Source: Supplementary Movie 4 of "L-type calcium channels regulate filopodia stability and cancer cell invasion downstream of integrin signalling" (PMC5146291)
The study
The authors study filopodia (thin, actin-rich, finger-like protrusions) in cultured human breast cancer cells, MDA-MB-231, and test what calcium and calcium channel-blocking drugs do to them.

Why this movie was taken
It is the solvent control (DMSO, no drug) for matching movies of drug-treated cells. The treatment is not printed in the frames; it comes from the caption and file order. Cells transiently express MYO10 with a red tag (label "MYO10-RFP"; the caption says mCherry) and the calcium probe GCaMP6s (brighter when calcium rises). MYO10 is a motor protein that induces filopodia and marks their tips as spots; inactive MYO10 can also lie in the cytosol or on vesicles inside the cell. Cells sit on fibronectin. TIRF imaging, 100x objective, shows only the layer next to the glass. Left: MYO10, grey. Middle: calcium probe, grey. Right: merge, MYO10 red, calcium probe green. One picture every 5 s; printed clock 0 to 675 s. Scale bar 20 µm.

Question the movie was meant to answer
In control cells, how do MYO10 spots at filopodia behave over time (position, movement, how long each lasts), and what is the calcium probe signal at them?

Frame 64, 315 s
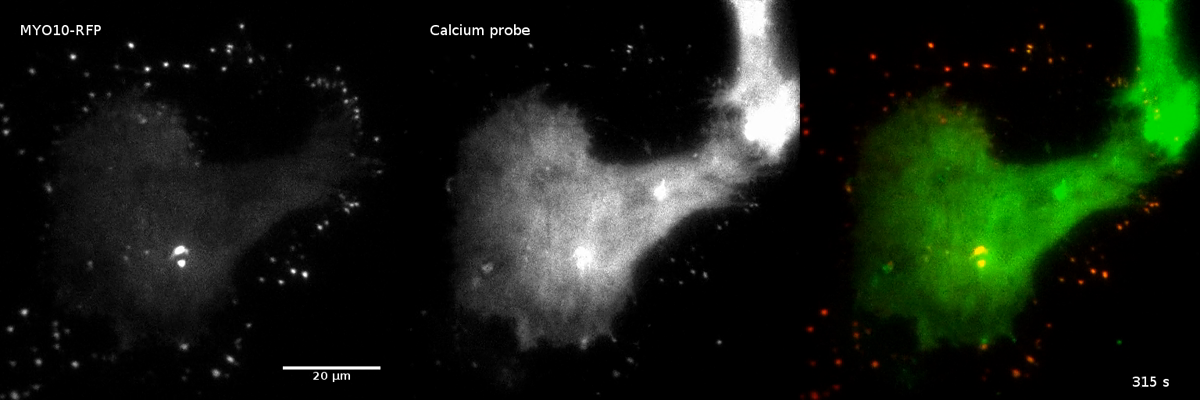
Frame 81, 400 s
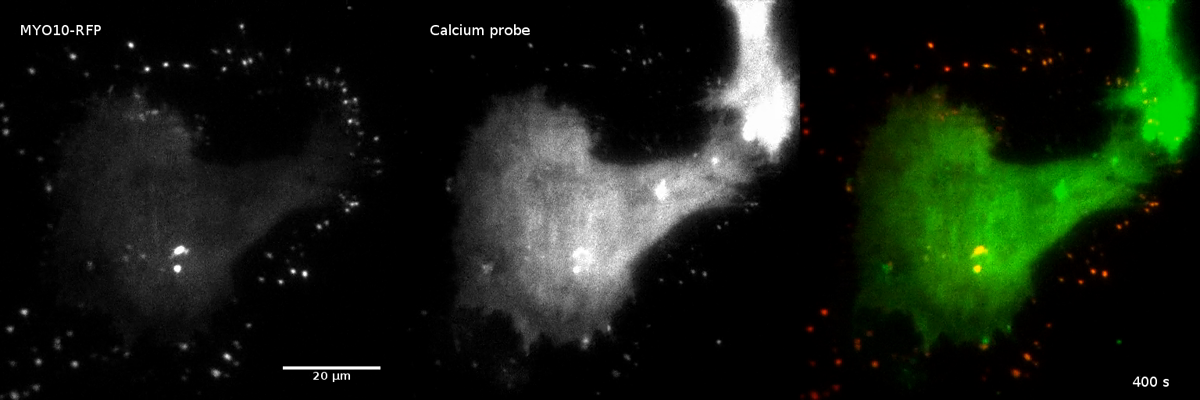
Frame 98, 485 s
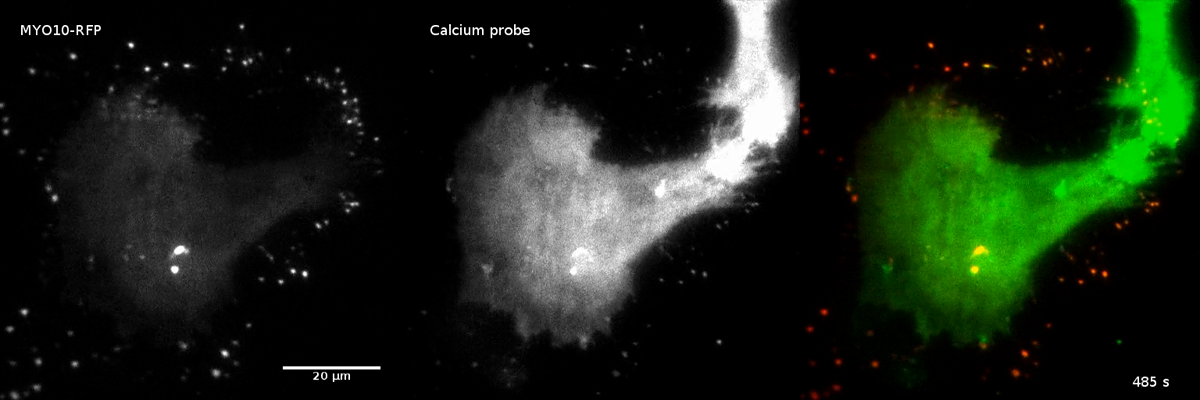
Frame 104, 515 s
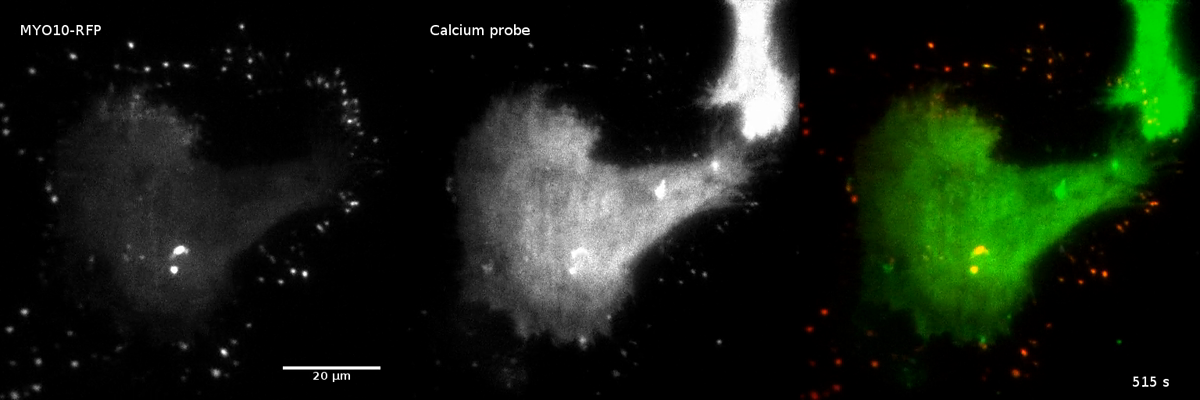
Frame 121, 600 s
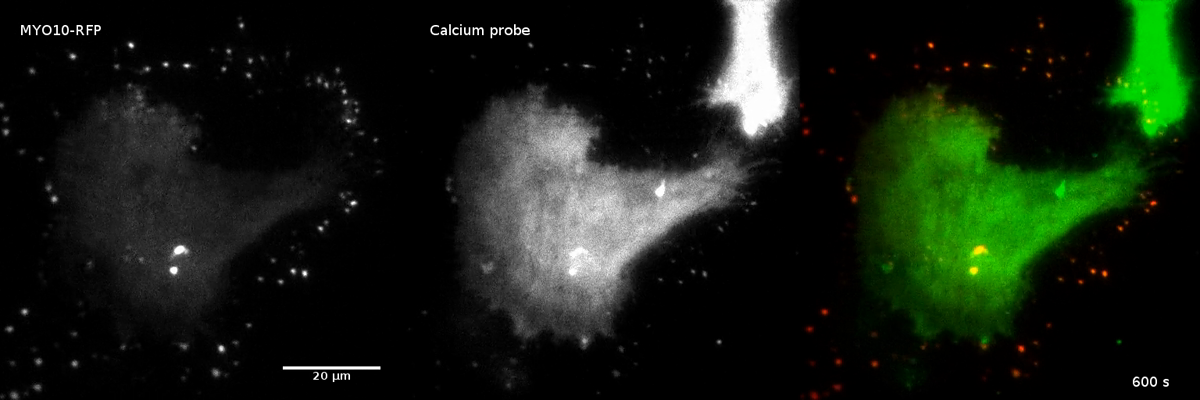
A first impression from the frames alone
A confined calcium surge fills only the contact end of the arm and clears within about 15 s. Frames: GCaMP6s starts to rise in a small area at 480 s, saturates over roughly 8-9 µm at 485-490 s, grades into the arm and is near baseline by 500 s. Diffuse MYO10 and the outline barely change, and the older bright patch in the arm lies outside the surge. It differs from the cell-wide rise at 225 s in place, strength and duration. It sits at the only visible cell-cell contact, while the neighbour there is slowly withdrawing. Established: store release, stretch-activated channels and junctional or paracrine signals can all give local rises. Inference: changing tension or loss of grip at the contact may have triggered it. A brief membrane tear during detachment, quickly resealed, would also give a strong local influx and is not considered in the notes. There is only one event.

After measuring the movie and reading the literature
Brief local calcium burst at a cell contact
In one control cancer cell, calcium at the end of an arm touching another cell jumped for about 15-20 seconds while the neighbour was withdrawing, but local bursts also occur away from contacts and the neighbour withdrew fast twice more without one, so a link with the contact is unproven.

The burst is real, but it is one strong surge at one contact of one cell, and its cause is untested. No dye, blocker, force measurement or second separating contact is available in these movies. The one timing test that could be run gave weak support.

What is seen: at the end of the arm that touches the neighbour, GCaMP6s begins to rise at 480 s, saturates at 485 and 490 s, and is within 4% of baseline at 505 s. Clipping hides the true peak, at least twice baseline. The clipped patch is about 9.5 µm long. Signal falls along the arm, with a faint later rise in the body. MYO10 at the same place hardly changes, so thickening or focus drift is unlikely. The arm, not the neighbour, appears to be the source: the rise grades into it, and the neighbour's stalk has almost no MYO10.

The first reader's 'only one event' needs correction. Two small rises returned at the tip at 525 and 535 s, with body and MYO10 flat. The tip had been quiet before, apart from the cell-wide event at 225 s.

The neighbour's edge also sped up about this time. With surge frames left out, its 20 s step from frame 100 is 1.2-1.3 µm, against at most 0.55 µm earlier. But it sped up again about twice later with no arm surge, so the match is 1 of 3. When the change in speed is compared with other moments, frame 98 ranks only 8th to 12th of 98. Order within 10 s is unresolved because the neighbour is clipped.

Other evidence also goes against a special role of contact. Local rises occur in this cell's body at 130-135 s, and Movie 3 has a +119% local event in a cell with no such contact there. The felodipine cell shows weaker regional rises. A chance spontaneous transient is therefore the leading reading. A resealed tear fits the time scale and is not excluded.

The paper uses this cell in Figure 4c, but for its first four minutes and for filopodia. Supplementary Figures 3 and 6 show other calcium experiments. Passages read do not mention this event. The nearest opened work is on traction-evoked Piezo1 flickers. What remains new is a strong example at a separating contact: a lead worth counting over many contacts with a less easily saturated probe, not a finding about detachment.

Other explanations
(a) Ordinary spontaneous local transient that happened to fall at the contact: about 0.5. For: local events elsewhere in 2 of 2 undrugged cells measured (this cell's body, Movie 3), and regional rises in the felodipine cell. Against: none in this movie is as strong or lasts as long, and the tip was quiet for 8 min before.
(b) Brief membrane tear, resealed: about 0.1. For: saturating rise, within the 10-60 s repair time given in PMC7029045. Against: partial rise one frame before the peak, two later small rises, no visible break. Not excluded without a dye.
(c) Signal from the neighbour (gap junction or paracrine): about 0.07. Its unsaturated pixels drift only from about 152 to 157 around the event, but the lobe is clipped, so this is poorly tested.
(d) Thickness, focus, gain or overlap artefact: under 0.05, from MYO10 and the limited area. A calcium-insensitive green marker was not imaged in this cell.

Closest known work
Nearest opened: PMC6685976, traction forces evoke local Piezo1 calcium flickers in TIRF without external force. Same: spontaneous local transients in adherent cells, there linked to force-bearing regions. Differs: flicker-type events in other cell types, channel identified, no cell separation. What is left as new: one saturating 15-20 s surge at a separating contact of a breast cancer cell.
PMC8577841 (opened): PIEZO1 activation and enrichment increase retraction in keratinocytes; free or wound edges.
PMC7029045 (opened): laser membrane tears cause calcium rises and waves; repair 10-60 s.
PMC9016622 (opened): compression or Yoda1 raises calcium in MDA-MB-231, often sustained.
PMC4398973, PMC5988567 (abstracts only): force and adhesion changes in contact repulsion; no calcium mentioned in the part seen.

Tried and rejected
Artefact of focus or thickness: not supported, MYO10 nearly flat. Part of a cell-wide rise: rejected, body 1.00x at 485 s. Local calcium only at contacts: rejected. Surge as a regular partner of fast withdrawal: not supported, 1 of 3 episodes. Arm-tip threshold jump at frames 98-99 is brightness, not movement. First edge tracker gave false values before frame 15 and after 126, replaced; its breakpoint fit is no longer relied on. My earlier wording that drug movies showed only edge detections was wrong: the felodipine cell shows regional rises.

